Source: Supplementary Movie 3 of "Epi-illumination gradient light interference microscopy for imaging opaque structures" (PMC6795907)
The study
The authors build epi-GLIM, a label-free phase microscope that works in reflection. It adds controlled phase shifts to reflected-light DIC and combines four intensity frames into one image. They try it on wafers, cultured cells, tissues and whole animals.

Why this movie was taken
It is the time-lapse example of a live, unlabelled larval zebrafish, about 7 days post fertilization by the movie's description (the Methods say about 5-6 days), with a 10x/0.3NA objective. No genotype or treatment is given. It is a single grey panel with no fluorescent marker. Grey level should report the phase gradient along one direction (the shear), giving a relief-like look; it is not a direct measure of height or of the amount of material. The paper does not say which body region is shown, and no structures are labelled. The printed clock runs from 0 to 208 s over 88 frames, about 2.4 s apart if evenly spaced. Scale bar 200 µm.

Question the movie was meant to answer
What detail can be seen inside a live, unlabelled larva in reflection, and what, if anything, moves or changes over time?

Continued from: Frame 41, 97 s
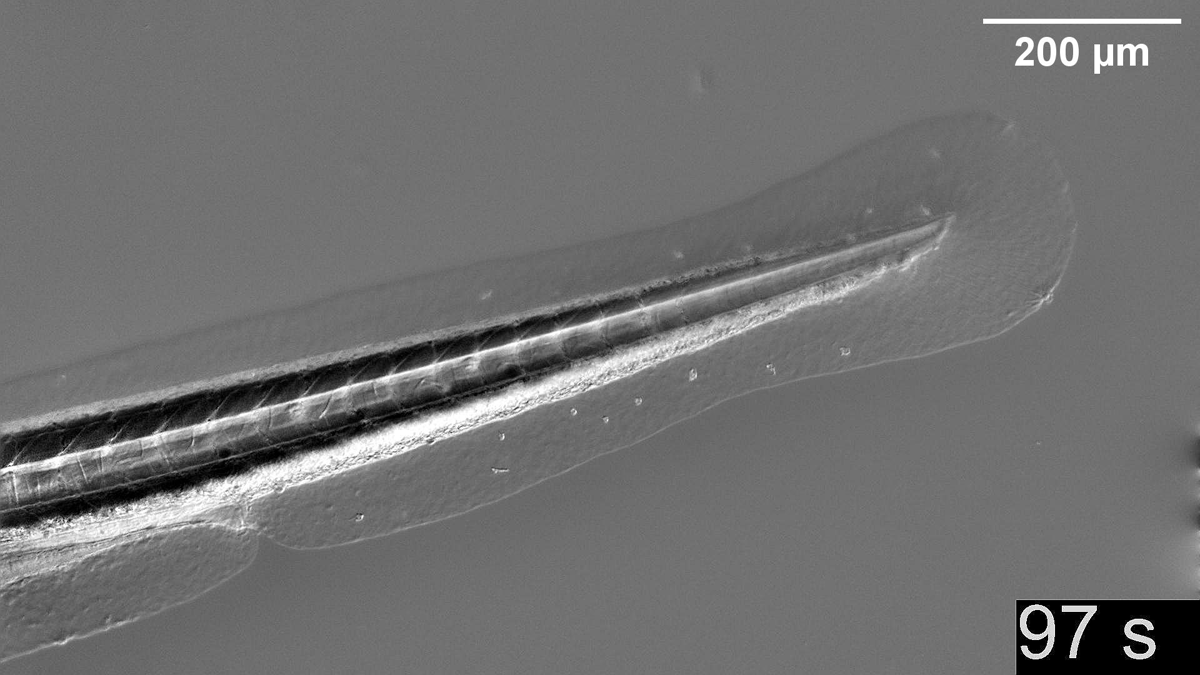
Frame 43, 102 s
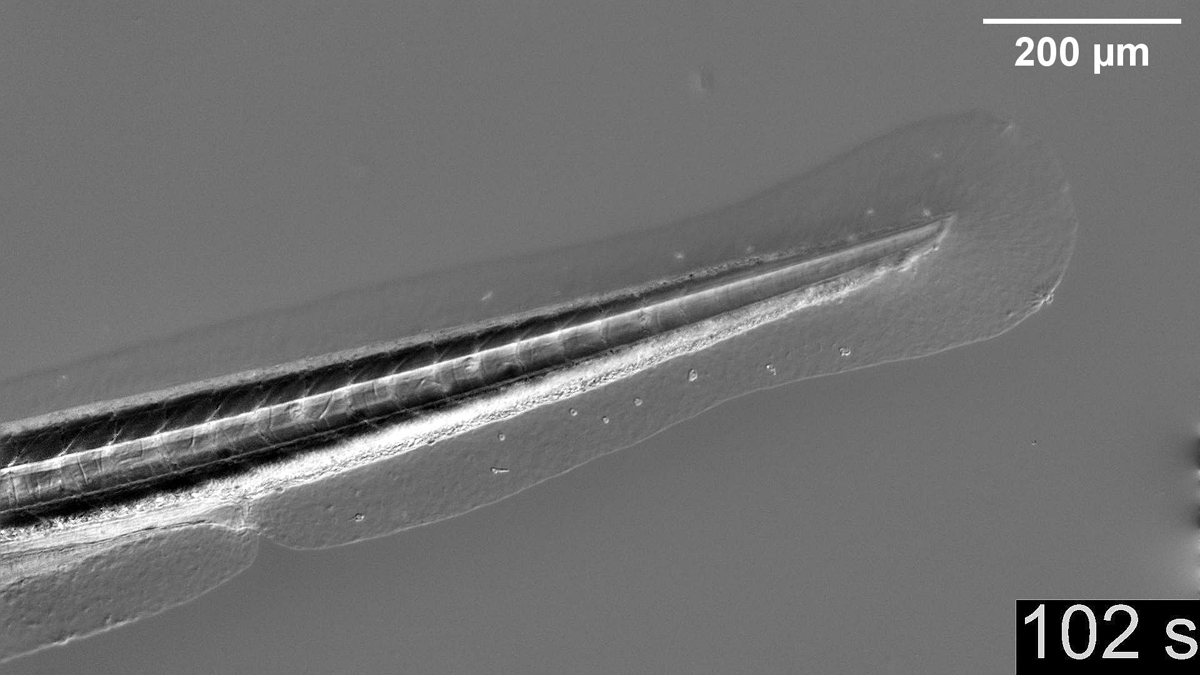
The tail holds its slight tilt for these 5 s, and its tissues pass through another slightly different focal layer. The ventral-fold bodies regain their dark rims without moving, so the loss of those rims at 97 s was optical and not a change in cell shape. The notochord's transverse walls soften a little in place, and the myosepta keep their attachment points, so no muscle block shortens.

The dorsal-fold bodies shift back tailward by about a micrometre, while the blurred speck outside the larva stays put. Their movement is probably an effect of being drawn out of focus, because the notochord beside them does not follow. A second, tiny speck beyond the ventral fin moves about 5 µm headward and is probably debris wandering in the medium.

Circulation continues: at each frame the texture of the caudal vein is replaced and the contents of the intersegmental vessels change, while septa and epidermis keep their pattern. The hindgut shows no contraction.

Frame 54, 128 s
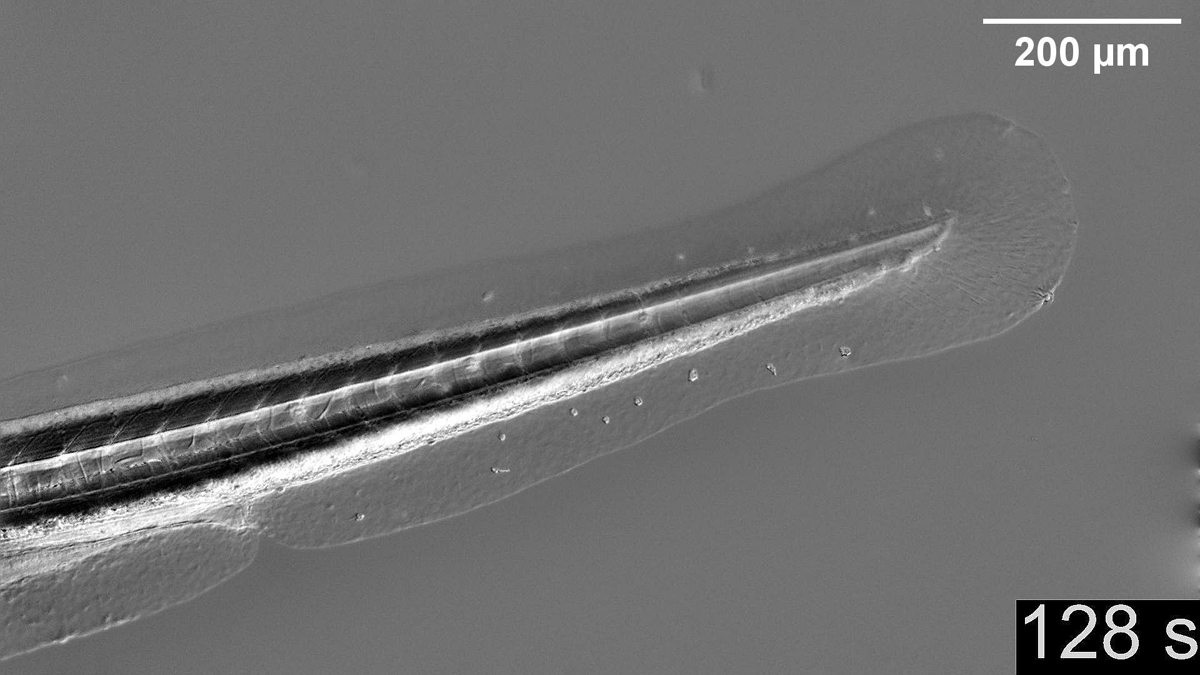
The tail keeps its slight tilt until about 106 s, then eases back to its earlier angle by 126 s, straight throughout. At 128 s another layer of it is sharp. The fan of probable actinotrichia is back around the notochord tip, as at 92 s, while the myosepta shorten to thin strokes. The same pairing returning supports fixed depths, with fin spicules separate from septa.

New at 128 s are fine lines running lengthwise in the dorsal muscle near the trunk, between the septa and roughly parallel to the notochord. They could be superficial muscle fibres, which in larval fish run nearly parallel to the body axis, although edges added by slight motion between exposures could look similar. Septal spacing is unchanged, so no contraction is shown.

Blood flow is unbroken over these 26 s. The caudal vein's texture is renewed at every frame, and dark beads come and go along the curved vessels that cross the notochord once per segment. The ventral-fold bodies hold their places, giving no sign of crawling. The tiny outside speck wanders a few micrometres with no steady course. The hindgut shows no travelling constriction.

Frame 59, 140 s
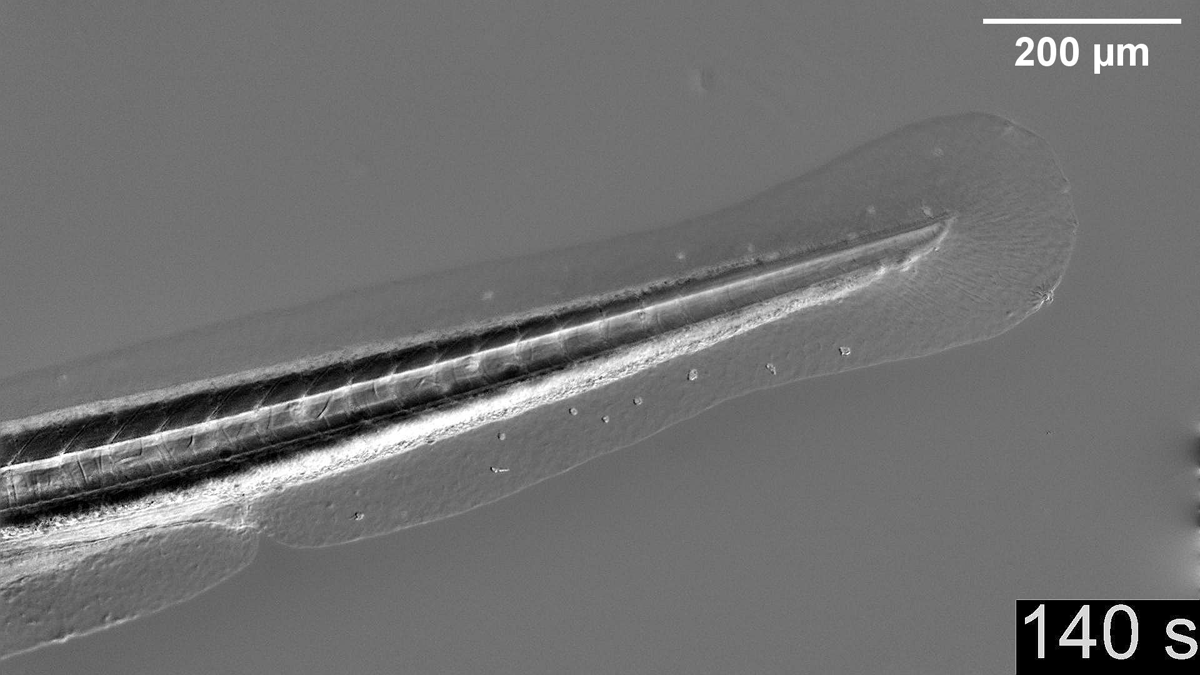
The tail stays at rest for these 12 s, and its tissues again move through focus without bending: the vent, notochord tip and ventral-fold bodies hold their places. The lengthwise lines in the dorsal muscle are gone by 131 s and do not return, while the myosepta lengthen into thin oblique lines with unchanged spacing. Muscle fibres cannot disappear, so the lines were either a superficial layer that left focus or, at least as likely, edges added by slight motion between exposures. The bright strokes inside the notochord fade with them, while its transverse walls remain.

The probable actinotrichia blur by 131-136 s, then the fan returns at 138 s and more faintly at 140 s, with the septa still drawn as thin lines. This weakens my 128 s claim that spicules and septa lie at separate fixed depths; a changing tilt of the tail in depth could pair them differently.

Blood passes through the still tail without a pause: the caudal vein's texture is replaced at every frame, though no single cell can be followed at this sampling. The hindgut shows no travelling constriction, and no crawling is seen.

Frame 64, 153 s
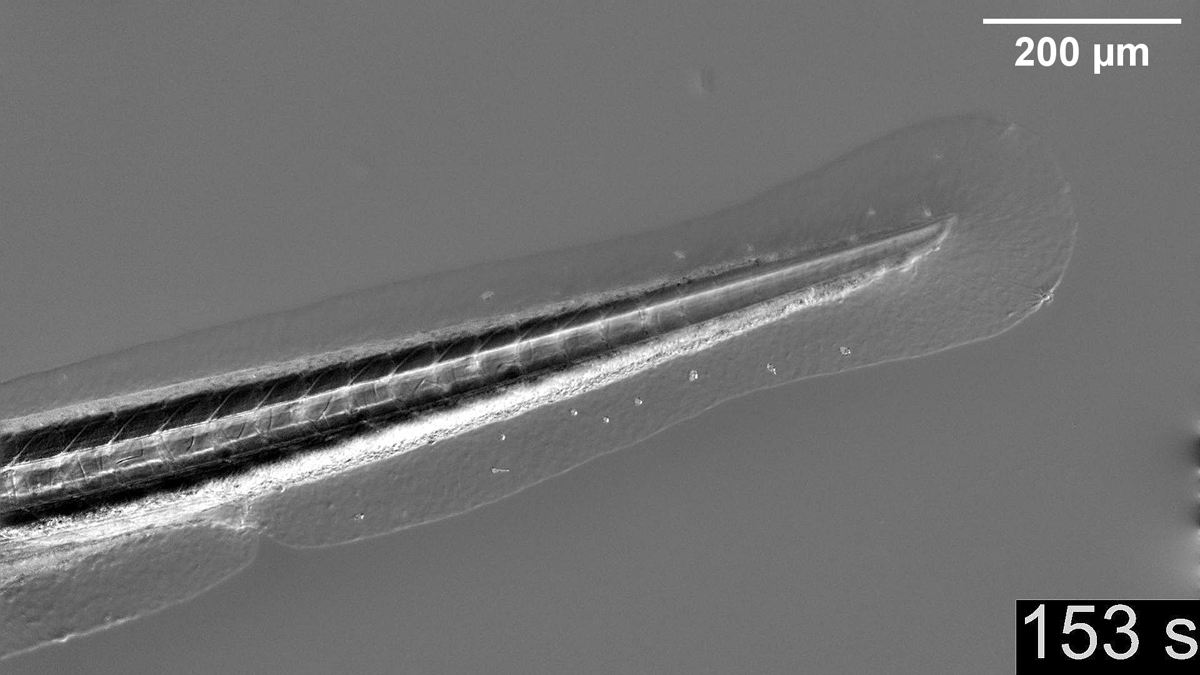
The tail stays at rest for these 13 s, and its tissues drift through focus until a quicker change in the last 2-3 s. The fan of probable actinotrichia fades from about 143 s, leaving a pebbled surface beyond the notochord tip by 153 s. The myosepta stay as thin oblique lines and brighten at 153 s from the same attachment points, so no muscle block visibly shortens.

Between 150 and 153 s a broken row of bright strokes appears lengthwise along the ventral half of the notochord. They could be the edges of vacuolated cells or of the notochord sheath coming into focus, or slight motion between exposures. Passing blood is unlikely to explain them, because they lie inside the notochord, away from the lines where flow renews the texture at every frame: the caudal vein, the notochord's ventral border and the intersegmental vessels. That flow continues at the same level here.

At the same moment the ventral-fold bodies lose their dark rims without moving, much as at 97 s, so this is again probably optical, not a change in cell shape. The hindgut outline wavers, with no travelling constriction.

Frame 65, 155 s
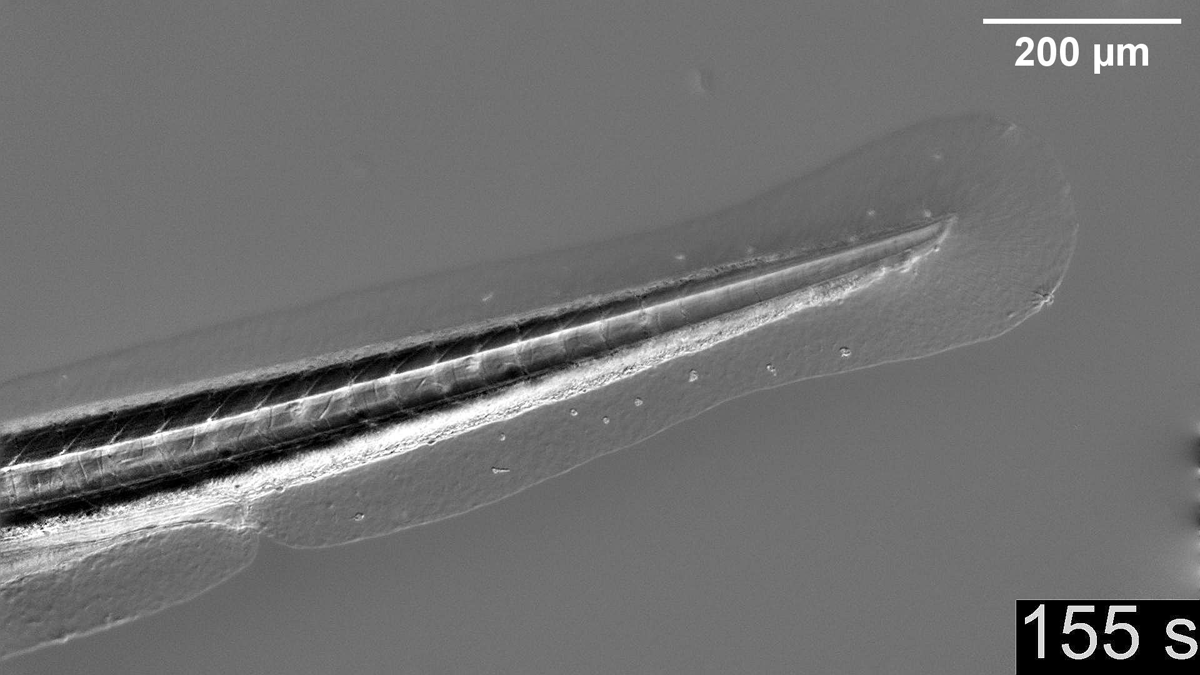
The tail stays at rest, and within about 2 s its tissues return to a focal layer close to the one before 153 s, so that change was another brief, reversible one. The broken row of bright strokes along the ventral half of the notochord is gone, while the transverse walls persist in place. The strokes go just as the ventral-fold bodies regain their dark rims, which favours sheath or cell edges leaving focus, or slight motion between exposures at 153 s.

The myosepta fade dorsally into shorter strokes but keep their attachment points along the notochord, so no muscle block visibly shortens. The hindgut's lower border sharpens toward the vent, while the dorsal fin margin blurs. This opposite change across the tail fits a slight roll, or a focus shift across a tilted tail. The hindgut shows no constriction, and the ventral-fold bodies do not crawl.

Blood flow is untouched by the focal jump. The caudal vein's texture differs as completely between these two frames as between any others, and the contents of the intersegmental vessels change, while the muscle septa remain recognisable.

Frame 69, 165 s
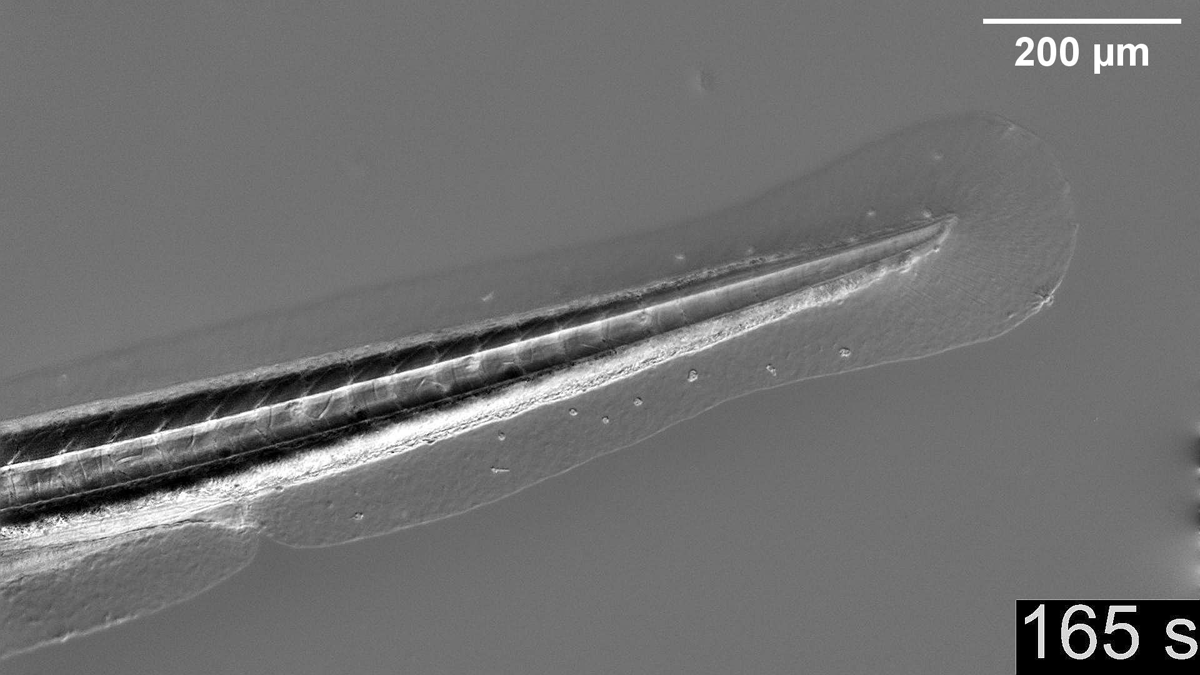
The tail stays at rest for these 10 s, tilting by less than a tenth of a degree, and its tissues drift gradually through focus without the brief jump seen at 153 s. The myosepta are drawn as longer thin lines around 160-162 s, then shorten to softer strokes by 165 s. They leave the notochord at unchanged points, so the muscle blocks show no sign of shortening. The notochord's transverse walls also keep their places, as expected of a stiff rod that nothing is bending.

The hindgut's lower border, crisp until about 160 s, softens by 165 s along much of its visible length. A peristaltic wave would narrow the tube at one point and travel along it; here the outline keeps its shape, so loss of focus is the better explanation. In the anterior gut of other 5-day larvae contractions recur about every 28 s (PMC11602112), so ten quiet seconds do not mean the gut is inactive. The ventral-fold bodies show no crawling. Blood keeps flowing in the caudal and intersegmental vessels, whose fine contents change at every frame.

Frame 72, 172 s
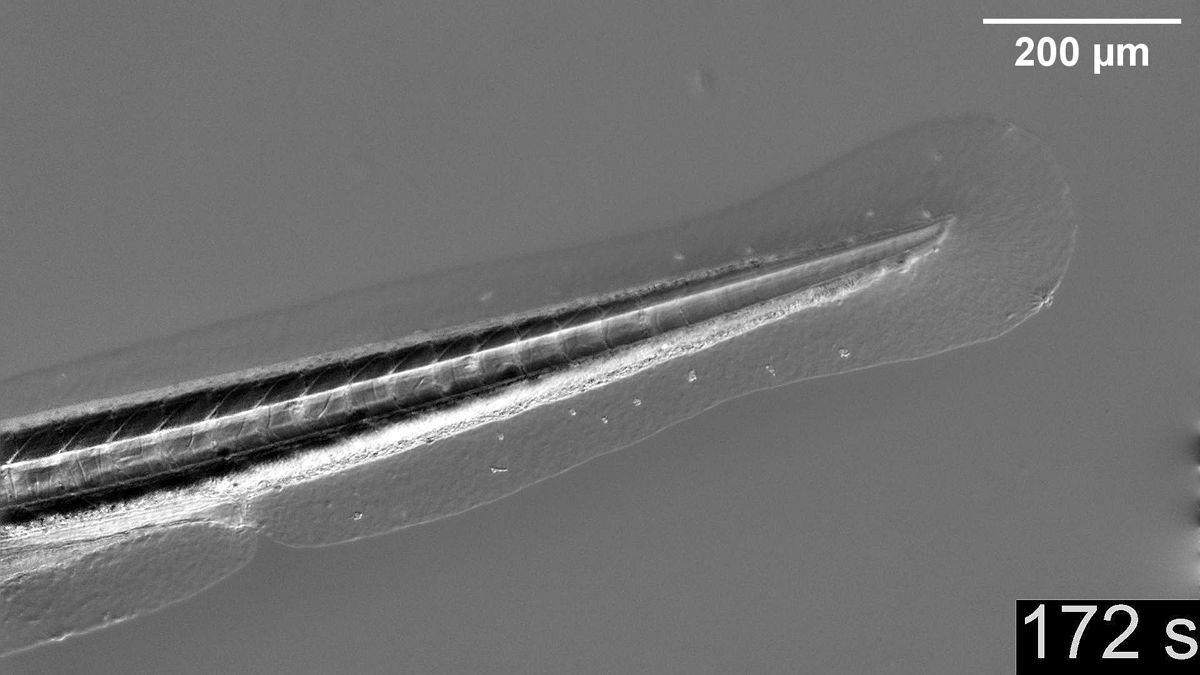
The tail turns again during these 7 s, this time the opposite way. By 172 s the trunk end in view has risen dorsally by about 1.3 µm, the notochord tip lies slightly further ventral, and the whole tail has slid headward by nearly 1 µm. The axis stays straight and the muscle blocks keep their length, so the larva is probably pivoting as a whole and not bending the tail. Myosepta that were short soft strokes at 165 s are long thin oblique lines by 170-172 s, leaving the notochord at the same points.

The hindgut outline almost disappears at 167 s, then returns crisply up to the vent by 170 s. Its loss along the whole visible length at once fits defocus better than a travelling contraction, and the later shift of gut and vent goes with the turn of the trunk.

A small dark spot on the notochord's ventral border becomes more distinct by 172 s without moving along it. It is probably a fixed structure, perhaps a pigment cell, since blood beside it never keeps the same pattern for two frames. The circulation continues, and the ventral-fold bodies show no crawling of their own.

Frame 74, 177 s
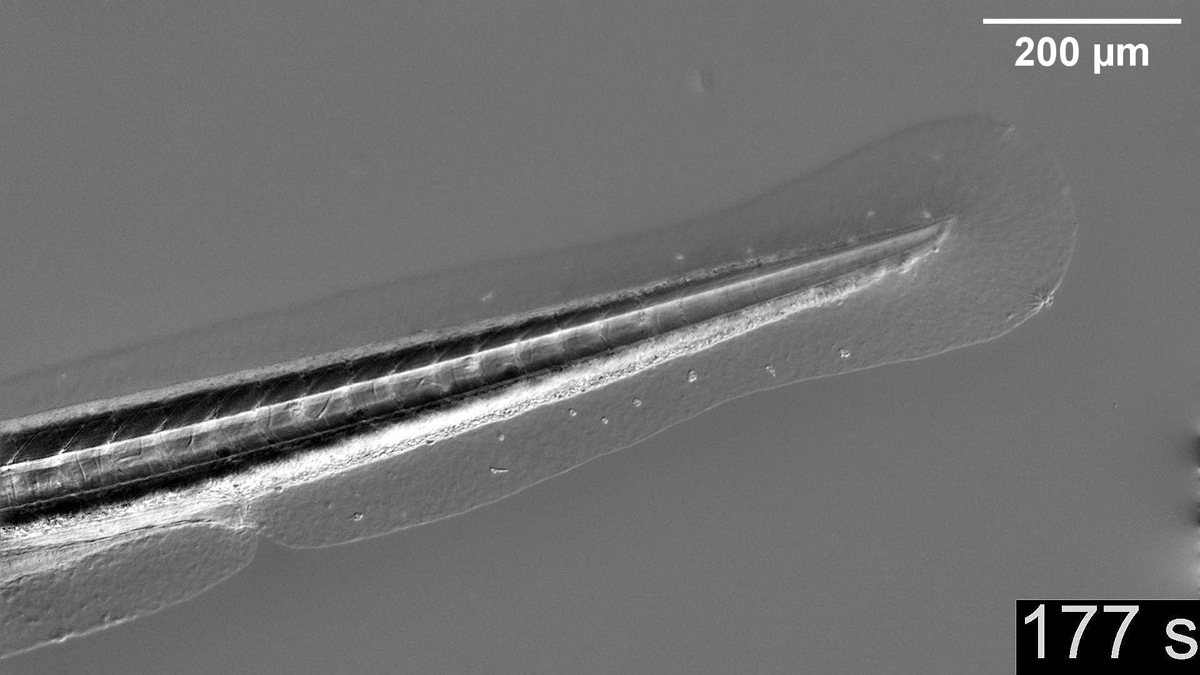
The tail reaches the limit of its turn at about 174 s, roughly a fifth of a degree from its earlier angle, and is swinging back by 177 s. The axis is straight at both times. The vent and the fin beside it move with the trunk, so the movement belongs to the body as a whole and not to the gut.

The myosepta, bright and continuous at 172 s, thin to shorter strokes at 174 s. By 177 s they are longer, fine lines whose dorsal ends curve tailward. Their attachment points along the notochord do not move closer together, so the curve probably shows a slightly different depth of the folded, chevron-shaped septum and not a muscle block pulling on it. The hindgut's lower border softens at 174 s and is crisp again by 177 s, with no constriction, so no peristaltic wave is shown. The dorsal fin margin stays blurred while the ventral fold remains clear, as expected if the tail lies tilted in depth.

The dark spot on the notochord's ventral border keeps its place on the tissue. Blood flow in the caudal vein continues, its texture new at every frame, and the ventral-fold bodies do not crawl.

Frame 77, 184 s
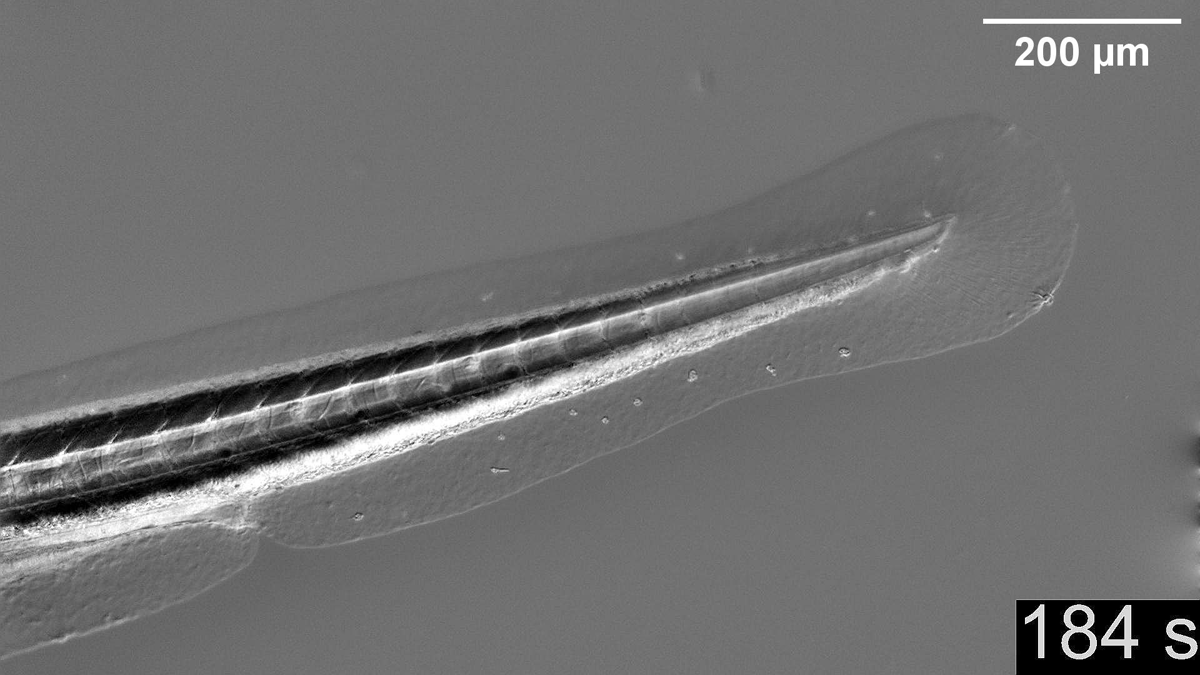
The tail swings most of the way back and is steady again by about 184 s, with its axis straight throughout. The whole pivot since about 167 s thus took some 15 s, about as long as the one that began at 34 s. The myosepta keep their long, curved dorsal ends at 179 s, shorten to softer strokes by 182 s, and are brighter near the notochord by 184 s. Their attachment points hold their spacing, so the muscle blocks do not visibly shorten.

The hindgut's lower border is crisp until 179 s, then loses contrast by 184 s while the tube keeps its course to the vent, so no peristaltic constriction is shown. Meanwhile the dorsal fin margin becomes slightly clearer and faint streaks, probably actinotrichia, return beyond the notochord tip. This exchange again suggests a small change of focus or roll.

The dark spot on the notochord's ventral border fades at 182 s and reappears in the same place, which a passing blood cell would hardly do. Blood cells in the vessels leave no such repeat: the vein's texture is replaced at every frame. The ventral-fold bodies do not crawl.

